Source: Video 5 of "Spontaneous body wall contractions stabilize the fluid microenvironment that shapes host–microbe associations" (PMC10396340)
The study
The authors use the freshwater polyp Hydra, which periodically shortens its whole body while attached by its foot. They combine video of body motion, fluid flow measurements, mathematical modelling and bacterial profiling to ask how these contractions relate to the bacteria on the outer glycocalyx, a mucus-like layer covering the ectoderm.

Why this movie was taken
It is a direct look at bacteria on a living polyp during a full-body contraction. A normal Hydra vulgaris AEP polyp was recolonized with Curvibacter sp. AEP1.3, a main colonizer, carrying chromosomally integrated sfGFP. White signal on the surface is the labelled bacteria, according to the caption. Single greyscale panel; the caption gives the view as the body column. A companion movie covers the tentacles. The printed clock runs from 0 to 105 sec. No scale bar is visible in the first and last frames, and the microscope and frame interval are not stated.

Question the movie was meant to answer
What, if anything, happens to the labelled bacteria on the polyp's surface while the animal moves?

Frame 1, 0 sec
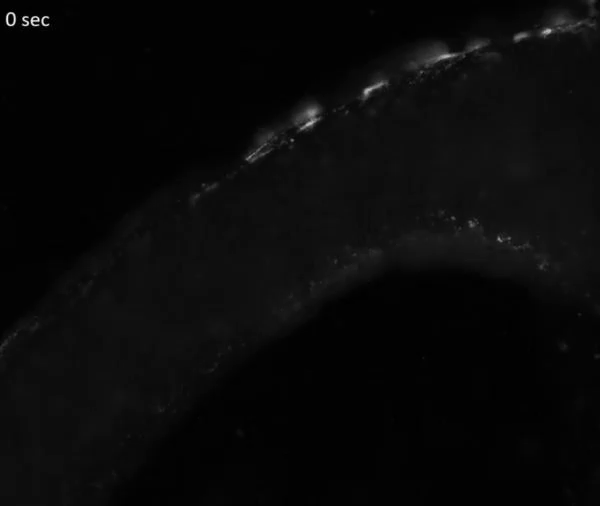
The Hydra body column is a two-layered tube: an ectoderm and an endoderm separated by mesoglea and surrounding a gastric cavity. The ectodermal epithelial cells do two jobs. Their bases carry longitudinal muscle fibres, which, when driven by the nerve net, shorten the whole animal; their outer faces secrete the layered glycocalyx, whose outer mucus-like part houses bacteria such as Curvibacter. Each contraction therefore deforms the bacteria's habitat and stirs the water next to it. The experiment asks whether the sfGFP-labelled colonists stay put, get rearranged or are shed when that happens.

At the start the column is a long, gently bent tube with smooth flanks, probably relaxed or extended, though one frame cannot establish that. Curvibacter lines the convex flank in dense streaks and clumps while the tissue between the flanks is only faintly visible, which fits a community held at the outer surface. Smaller, scattered clusters lie just inside the concave edge, on wall facing the viewer; that edge itself is a defocused haze, so the load it carries cannot be judged. Part of the convex rim's brightness may come from looking edge-on through the layer, so brightness is not a cell count. The surrounding water holds only a few faint specks, leaving a nearly clean background against which any released bacteria could be noticed.

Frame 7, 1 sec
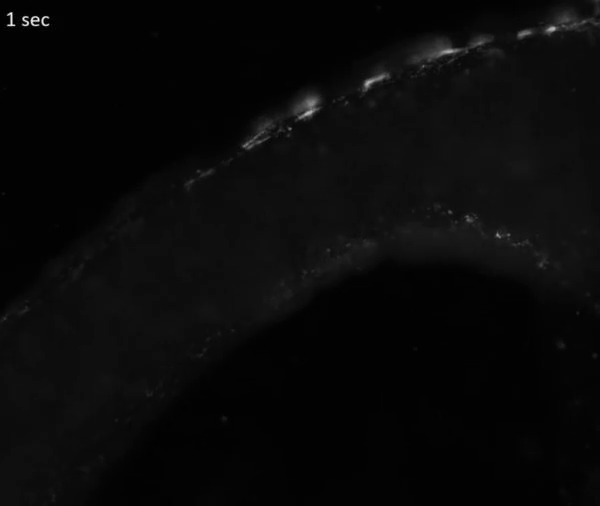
The polyp is swaying rather than contracting: one stretch of the column swings steadily toward its convex side, while the opposite stretch barely moves. That uneven motion argues against simple drift of the field. Spacing between recognizable Curvibacter clumps along the convex flank is essentially unchanged, and on the concave flank it is the same or very slightly larger, so the tube is pivoting and perhaps unbending a little without shortening. Slightly unequal tension in ectodermal muscle around the column could do this, as could passive bending from movement beyond the view.

The colonists travel with the epithelium, keeping their order and clump shapes, as expected if the glycocalyx holds them. A few specks in the water beside the concave flank shift in roughly the same direction as the nearby body, probably carried by water the column drags along. They were already free at the start, so no shedding is evident yet.

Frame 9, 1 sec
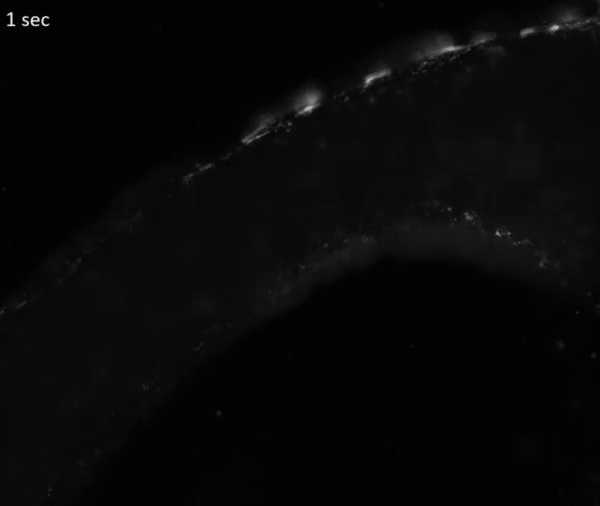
The polyp is still swaying in the same direction and has not begun to contract. The stretch that was already moving keeps swinging toward its convex side, while the tissue around the brightest concave-flank clusters hardly moves. Curvibacter clumps along the convex flank keep their order and nearly their spacing. The outermost ones may be a fraction further apart, which would suit slight elongation or unbending, but not the shortening expected if the ectodermal longitudinal muscle were firing together.

The colonists still ride with the epithelium, as the earlier frames suggested: the paired streaks and the bent clump hold their shapes, with no visible sliding or detachment. A free speck off the moving part of the concave flank follows it, while specks beside the quieter stretch barely shift. This supports water being dragged along locally by the body, rather than a uniform current. A wall streak that becomes clearer has probably tilted into focus, not gained bacteria.

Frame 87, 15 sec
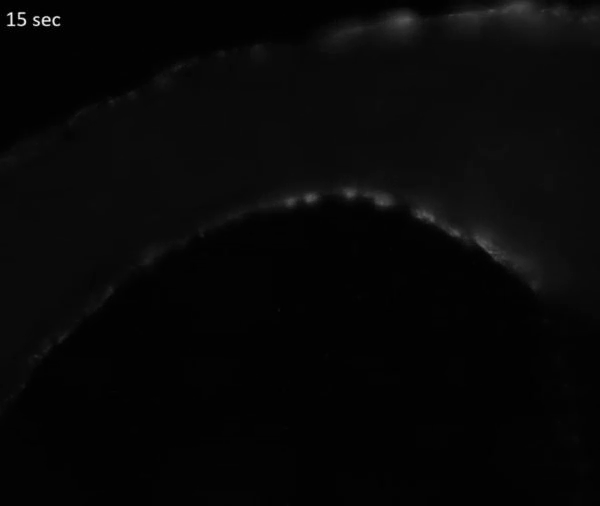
The polyp bends and then partly unbends over these 14 seconds, with no clear whole-body contraction. The column swings further toward its convex side, its inner curve sharpens into an angle around 10 sec, then opens to a smooth arch by 15 sec. Column width barely changes, whereas general longitudinal shortening should thicken it. One-sided muscle tension, then its release, could explain this, as could movement beyond the view.

Curvibacter appears to follow the wall's deformation: two clumps crowded at the angle separate as it opens while their neighbours keep nearly the same spacing and order, as expected if the glycocalyx holds them. The water stays nearly clear, so no shedding is evident.

The scattered colonists across the column around 3–6 sec and the bright inner rim from 8 sec came into view as the focal depth relative to the body changed, not through migration or growth. The concave rim proves to be well colonized once it is in focus.

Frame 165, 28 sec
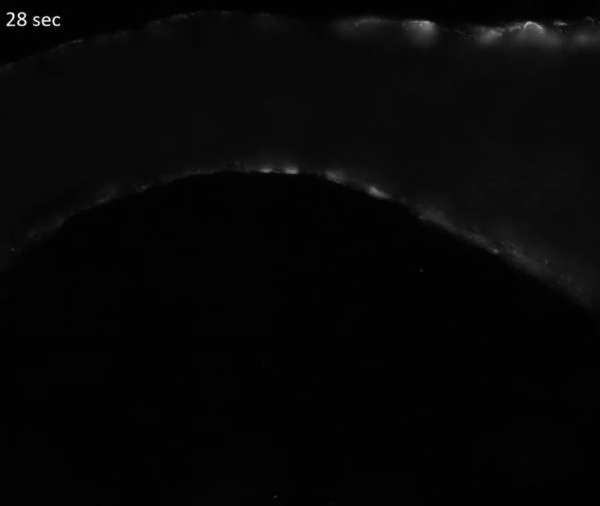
The polyp keeps unbending, steadily at first and more slowly after about 26 sec, and its slimmer part is also lengthening; there is still no whole-body contraction. The inner arch flattens as one arm of the column swings toward the convex side, while that arm narrows by roughly 7%. Narrowing is what a closed, fluid-filled tube does as it stretches, so relaxation of longitudinal ectodermal muscle probably contributes, perhaps with tension in the circumferential muscle of the endoderm (arrangement known from PMC10942621). A pull from beyond the view remains possible.

Curvibacter clumps act as markers of wall strain. Four along the concave rim keep their order but spread apart by roughly a fifth. On the convex flank the answer depends on place: two bright clumps near the wide end come slightly closer, while a fainter patch on the slimmer arm moves about 5% away from its bright neighbour. Unbending alone should not stretch both flanks of the slim arm, so extension is probably added to it. The colonists thus appear to be carried by a deforming glycocalyx rather than sliding over it.

Brightening along the convex flank and blurring elsewhere alternate with focal depth, so they do not show gain or loss. Only isolated specks appear in the water and none is seen leaving the wall, so shedding remains unshown.

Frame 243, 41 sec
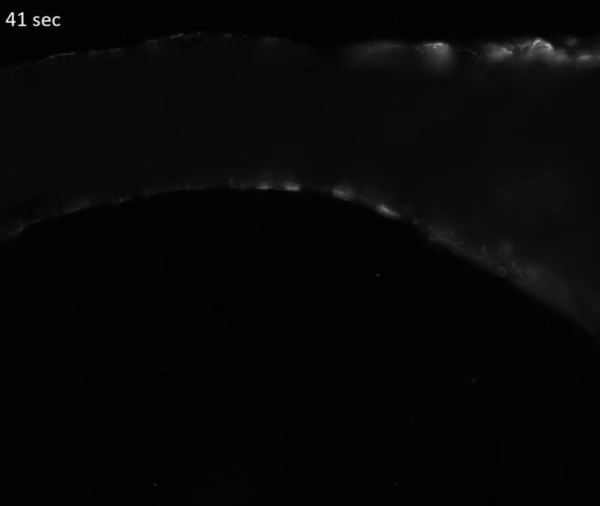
The polyp continues to unbend, but unevenly, while its slimmer arm goes on lengthening and narrows by about another tenth; there is still no whole-body contraction. One arm of the inner arch flattens throughout, fastest before about 32 sec. The arm with the bright convex clumps pivots toward its convex side until about 37 sec, then swings back, so tension is probably shifting between opposing longitudinal muscles, although movement beyond the view could also drive it.

Curvibacter again marks the wall's deformation. Four concave-flank clumps spread by about a tenth, mostly early, and a patch on the opposite flank of the slim arm moves nearly as much away from its bright neighbour. Similar stretch on both flanks, with narrowing, fits extension of this stretch better than bending alone. Two convex-flank clumps nearer the wide end separate slightly until 37 sec and draw closer by 41 sec, a local, reversible excursion that suggests bending there. Clumps emerging inside the concave edge probably reflect tilt or focus.

A free speck drifts along the concave flank until about 37 sec, then stalls, while nearby clumps barely move lengthwise. Local water therefore slips past the colonists rather than simply following the wall, as earlier notes suggested. None visibly detaches, consistent with glycocalyx anchorage.

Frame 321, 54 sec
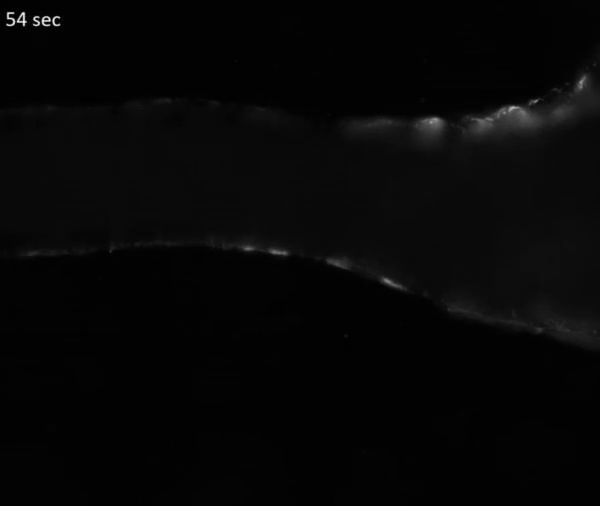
The polyp switches from unbending to bending the other way near its wide end: the formerly convex flank there curves inward, giving the column a slight S-shape. The change is small until about 45 sec and fastest to about 50–52 sec. The slimmer arm keeps swinging toward the old convex side, then reverses after about 50 sec. Longitudinal muscle on the newly indented flank has probably shortened locally, though a pull from beyond the view could do the same.

Curvibacter clumps report opposite strain on the two flanks. Two bright convex-flank clumps draw together by roughly a quarter by 50 sec, then separate slightly, while four opposite clumps end up about a sixth further apart. Column width hardly changes, so this is bending, not yet whole-body contraction.

The clumps keep their order, consistent with anchorage in a deforming glycocalyx. A few specks appear in water beside the compressed flank from about 50 sec, but none can be traced to a clump, so shedding remains unproven.

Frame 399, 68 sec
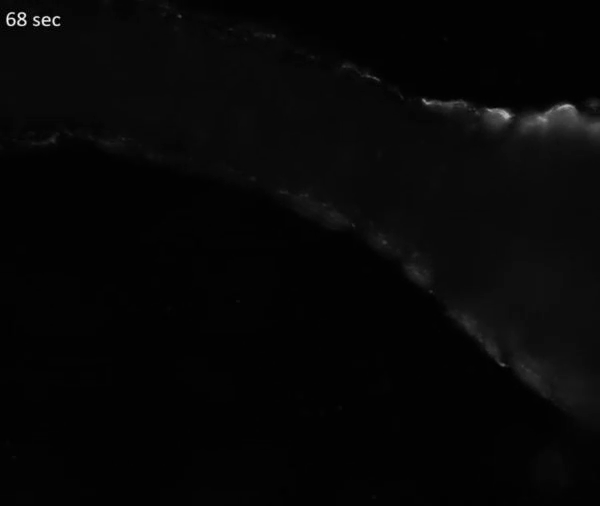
The slimmer arm first bends strongly toward the old convex side, then from about 66 sec the column starts to shorten as a whole. The swing is slow until about 59 sec, fast to 65 sec, then partly reverses at the arm's far end, where the concave rim kinks, as the arm is drawn toward the wide end. One-sided longitudinal muscle probably drives the bend. The shortening is different: between 66 and 68 sec two bright clumps on the indented flank come about a quarter closer, clumps on the opposite flank come roughly a sixth to a fifth closer, and the arm widens by about a tenth. Crowding on both flanks with thickening is what ectodermal longitudinal muscle acting around the whole tube should produce, so this is probably the onset of the body contraction.

The bacteria-bearing surface on the indented flank becomes scalloped, probably as ectoderm and glycocalyx buckle under compression. The clumps keep their order, so the layer folds with its colonists. Concave-flank clumps blur through focus or rotation, which need not mean loss.

Between 61 and 65 sec, what is probably one free speck moves with the swing, suggesting water follows the departing wall. Faint haze outside the folds cannot be traced to detachment.

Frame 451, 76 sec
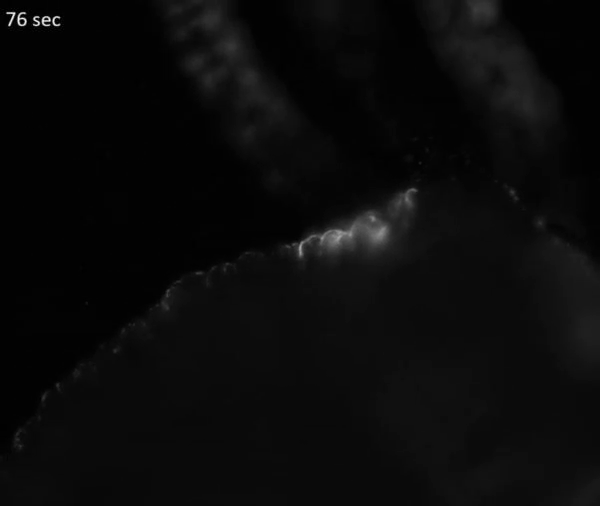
The polyp makes its full-body contraction, and it does so in bursts rather than one smooth pull. Shortening builds to about 70 sec, jumps between about 70.5 and 72 sec, slows, then jumps again at 74.5–75.5 sec. The column thickens to nearly twice its width near the bright colonists by about 73 sec, after which the opposite flank leaves view. The slimmer part is first drawn toward the wide end. Between 71 and 72 sec the tentacle bases, mottled probably by their battery cells, are pulled into view, identifying the wide end as the head end. Ectodermal longitudinal muscle probably shortens nearly all around the tube, and gastric fluid resists compression, so the body widens. Repeated jerks fit the contraction burst known in Hydra, in which ectodermal and endodermal muscle can be active together (PMC7452734).

Curvibacter crowds together. Bright patches below the tentacles approach first; in the second jump the row of arcs along the flank loses about a fifth of its span in roughly a second, as the head moves footward and the lower flank moves headward. The flank becomes a row of small domes outlined by bacterial arcs, probably bulging or folded ectoderm beneath the glycocalyx. The increased brightness there reflects packing and depth, not growth.

Specks around the tentacle bases arrive with the head and keep the same arrangement relative to it from about 72 to 74 sec, so most are probably attached to a blurred tentacle base or the head surface. No clump visibly detaches, so contraction compresses the colonized layer without demonstrable shedding.

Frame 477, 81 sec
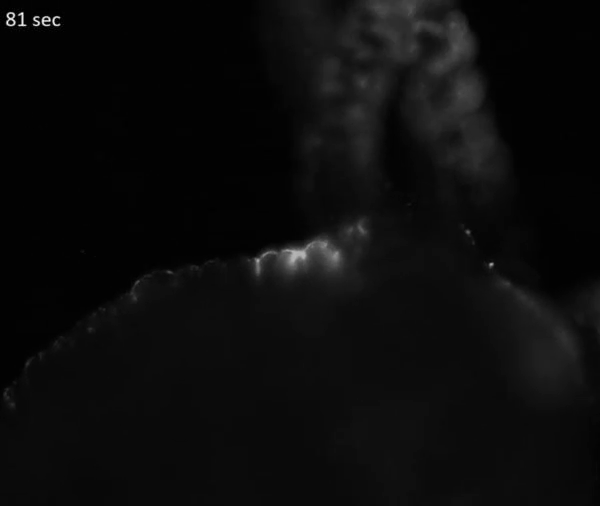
The polyp stays contracted and tightens further in two more quick steps, at about 77.5–78 and 80.5–81 sec. The brightest patches below the tentacles shift footward while the opposite end of their flank moves headward, so the flank shortens from both ends. The bacterial arcs span roughly 12–15% less distance by 81 sec, most of it lost in the first step. These steps follow those near 71 and 75 sec at intervals of roughly 3–4 sec, which looks like successive pulses of a contraction burst; in other Hydra, successive contractions driven by column motor neurons came about 2–3 sec apart (PMC8144215). Turning of the body may foreshorten the flank as well. The opposite shoulder, now better in view, gives the trunk a blunt dome shape.

The tentacles jerk at both steps: they swing together, appear to cross by 79 sec, then partly separate. Their own muscle may fire with the trunk's, or their bases may be moved by it.

Curvibacter keeps its order and arched outlines as the domes draw closer, consistent with anchorage in a folding glycocalyx. The small specks between the tentacle bases become fainter and fewer from 78 sec as the head tilts and tentacles cross in front, so defocus or masking is likely, though loss is not excluded. A free speck moves headward alongside the flank, as wall or tentacles drag the water; no visible clump detaches.

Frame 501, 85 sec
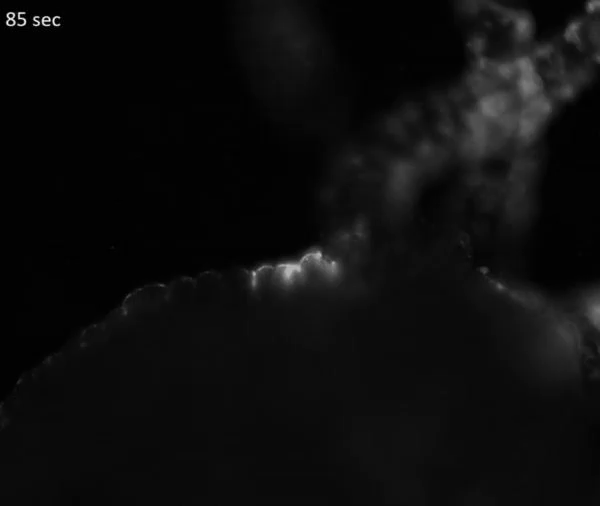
The polyp holds its contraction while its tentacles keep moving. The bacterial arcs below the tentacles settle slightly footward with the flank, and after about 82 sec their spacing opens by roughly 5% before levelling off near 85 sec. That slow slackening fits muscle partly relaxing after the last quick step, but it is too small to count as re-extension. One tentacle swings footward, away from its neighbour, until about 83 sec, pauses, then bends quickly back and lies across it by 85 sec. One-sided shortening of the tentacle's own longitudinal muscle probably drives this, since its base barely moves. The jerk comes about 4 sec after the previous one, so it may belong to the same rhythm, although the flank no longer steps with it.

A free speck beside the quiet flank drifts footward to about 83 sec and then headward, matching the tentacle's reversal. The tentacle probably stirs the water past the colonists.

Curvibacter keeps its order on the domes despite this flow, as expected for bacteria held in the glycocalyx. Spots on the opposite shoulder fade or turn into rings as they defocus, which does not show release, and no clump visibly detaches.

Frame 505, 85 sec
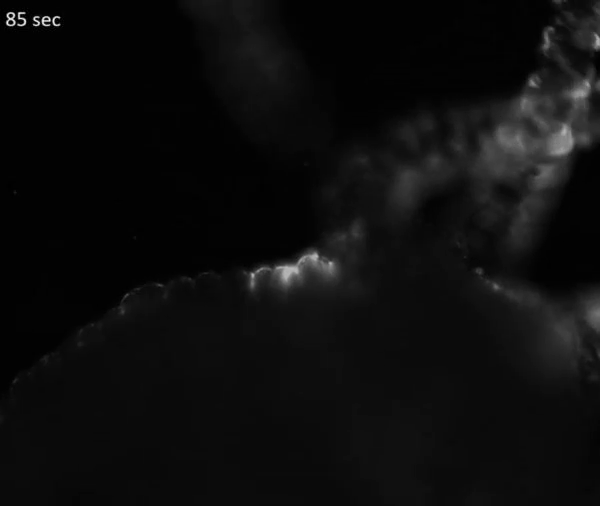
The polyp stays contracted while its tentacles splay apart in well under a second. The two overlapping tentacles swing together toward the opposite shoulder, and a third, blurred tentacle swings the other way, over the bacteria-bearing flank. The overlapping pair barely moves at the bases and most at the outer parts, so muscle within each tentacle probably drives the bending. Sharper cell outlines probably reflect focus.

Two free specks at different distances from the flank both drift headward at about the same rate, while nearby Curvibacter arcs hold still or slip slightly footward. Water is therefore sliding past the colonized surface, not simply following the wall. The specks travel opposite to the blurred tentacle but in the same sense as the overlapping pair, so that pair is a likelier driver, although depth is unknown.

The arcs keep their order and domed outlines, consistent with glycocalyx anchorage. Flank spacing changes by only a few percent, too little to call re-extension. A faint speck appears near the tentacle bases, but its source cannot be traced.

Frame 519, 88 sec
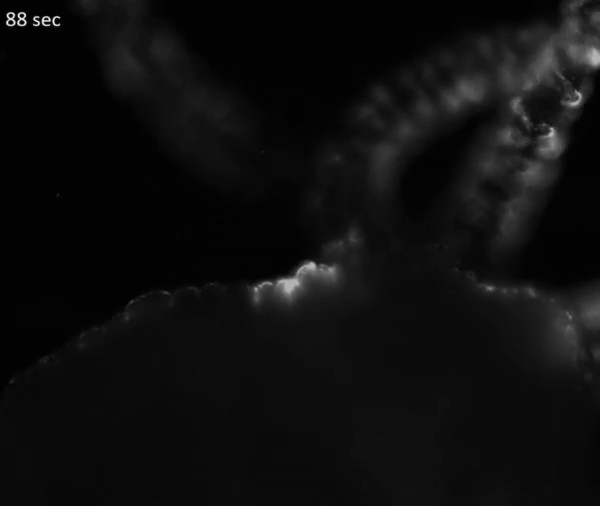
The polyp stays contracted while its tentacles rearrange, and the upper trunk settles slightly footward. The bright Curvibacter domes below the tentacles drop a little relative to the lower flank, flattening that shoulder, but arc spacing is essentially unchanged. The body is therefore tilting or changing shape locally rather than re-extending.

After about 87 sec, one of the overlapping tentacles lifts away from the trunk and its arch opens, probably as tension on its inner side relaxes or muscle on its outer side shortens. The blurred tentacle keeps bending over the colonized flank throughout.

A free speck drifts headward quickly to about 87 sec, then slows as the overlapping tentacle lifts, again suggesting that tentacles help set the flow past the anchored arcs.

A row of clusters sharpens along the opposite shoulder, where spots had blurred earlier. Their return with focus or tilt supports defocus, not release, as the explanation for that fading. No clump visibly detaches.

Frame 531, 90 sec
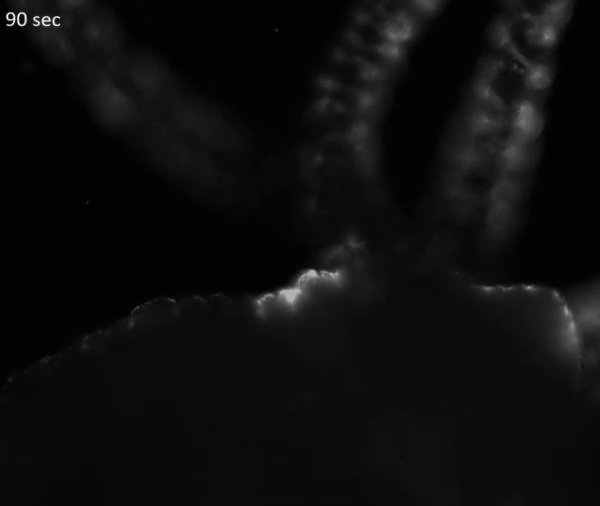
The polyp stays contracted while the once-overlapping tentacles straighten and separate. Both swing toward the brightly colonized flank, fastest until about 89 sec, and the arched one nearly straightens over a base that hardly moves. Its inner-side longitudinal muscle is probably relaxing, or its outer-side muscle pulling. The blurred tentacle bends a little further over the flank.

The upper trunk keeps settling: the bright Curvibacter domes drop footward and shift slightly toward the body's midline, while the lower flank barely moves. Arc order and spacing are essentially unchanged, so this is further reshaping or tilt, not re-extension. The opposite shoulder squares off, and clusters along it sharpen into a nearly continuous line, best explained by the edge rotating into focus.

One free speck near the flank drifts steadily headward, several times farther than the nearby arcs shift, while another farther out nearly stalls after 89 sec. Water flow is therefore uneven and still slips past the anchored colonists, none of which visibly detaches.

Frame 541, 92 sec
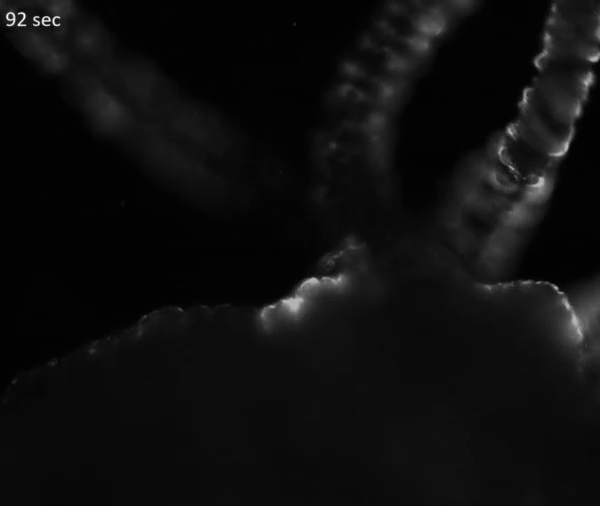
The polyp keeps its trunk contracted while two tentacles reverse their swing and lean toward the opposite shoulder. Both still edge the old way just after 90 sec, turn by 91 sec, and continue more steadily. The outer one appears to be drawn abruptly toward its base as it turns: what is probably the same constriction ends up about two-thirds as far from it. Fast tentacle muscle shortening could do this, though tilt would also foreshorten it.

That tentacle snaps into focus, revealing a scalloped outline. The rims are best read as Curvibacter coating bulging battery cells, so some of the earlier mottling was probably blurred bacteria, not new colonization.

Two free specks now drift the same way as the swing, starting as it reverses. One moves several times farther than the nearby flank arcs, strengthening the case for tentacle-driven flow. The arcs settle slightly footward with unchanged order and nearly unchanged spacing, and none visibly detaches. A faint new speck near the blurred tentacle cannot be traced to a source.

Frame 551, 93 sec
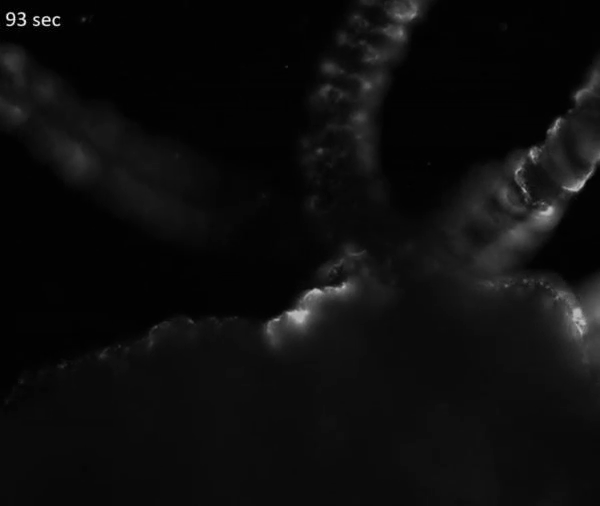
The polyp holds its trunk contraction while the tentacles spread. The outer tentacle keeps swinging toward the opposite shoulder, mostly early in the interval, then slows. The middle one reverses slightly toward the brightly colonized flank, and the blurred one continues footward over it. Separate motions fit independent bending by each tentacle's own longitudinal muscle, though tilting of the head could contribute.

The flank's Curvibacter arcs shift slightly footward and inward, with order kept and spacing within a few percent, so re-extension is still not evident. On the opposite shoulder, the bacterial line opens into separate clusters inside the edge, probably as that surface tilts toward the viewer. These are not new colonies.

What is probably one free speck hangs nearly still, then drifts footward as the middle and blurred tentacles move; another, beside the outer tentacle, barely moves during its swing. Tentacle stirring thus appears local or depth-dependent. Neither speck can be traced to a clump, and none visibly detaches.

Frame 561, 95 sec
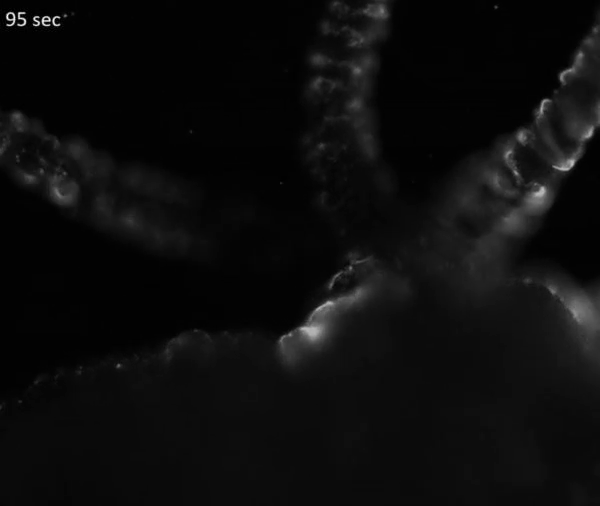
The polyp stays contracted, but its head end now tilts toward the brightly colonized flank. After a near pause until about 94 sec, that flank sinks footward and inward, the blurred tentacle dips, the middle one leans the same way and the outer one reverses, lifting headward. These shifts fit one turn of several degrees, so the tentacles' motion now looks largely shared rather than independent. One-sided shortening of trunk longitudinal muscle, or bending lower in the column, could drive it.

Curvibacter arcs on the flank and rims on the outer tentacle keep their order and nearly their spacing, so re-extension is not evident. The dipping tentacle sharpens into rings around what are probably bulging battery cells, while the opposite shoulder's clusters blur; tilt and focus explain both.

Two free specks between the dipping and middle tentacles drift headward as the flank and dipping tentacle move footward. Water therefore slips past the attached colonists, none of which visibly detaches.

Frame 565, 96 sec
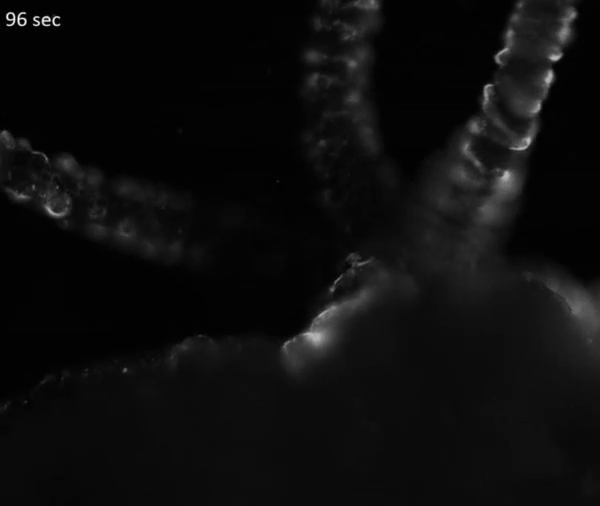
The polyp holds its trunk contraction while the outer tentacle swings rapidly toward the middle one, by roughly 15–20° in under a second. Its base stays almost in place, and the other two tentacles turn only a few degrees. The head tilt described earlier therefore cannot account for most of this motion; shortening of the tentacle's own longitudinal muscle along the side facing the middle tentacle, near its base, probably does.

Curvibacter rims on the swinging tentacle act as strain markers: their spacing and order barely change, so this part of the tentacle pivots without measurably shortening. The flank's colonists keep their spacing too, shifting only slightly inward and footward, so re-extension is still not evident.

Two free specks between the dipping and middle tentacles now drift sideways in the direction of the outer tentacle's swing, opposite to the flank's inward shift. That favours tentacle stirring over wall drag. Neither traces to a clump, and no colonist visibly detaches. Sharper rims on the dipping tentacle reflect focus.

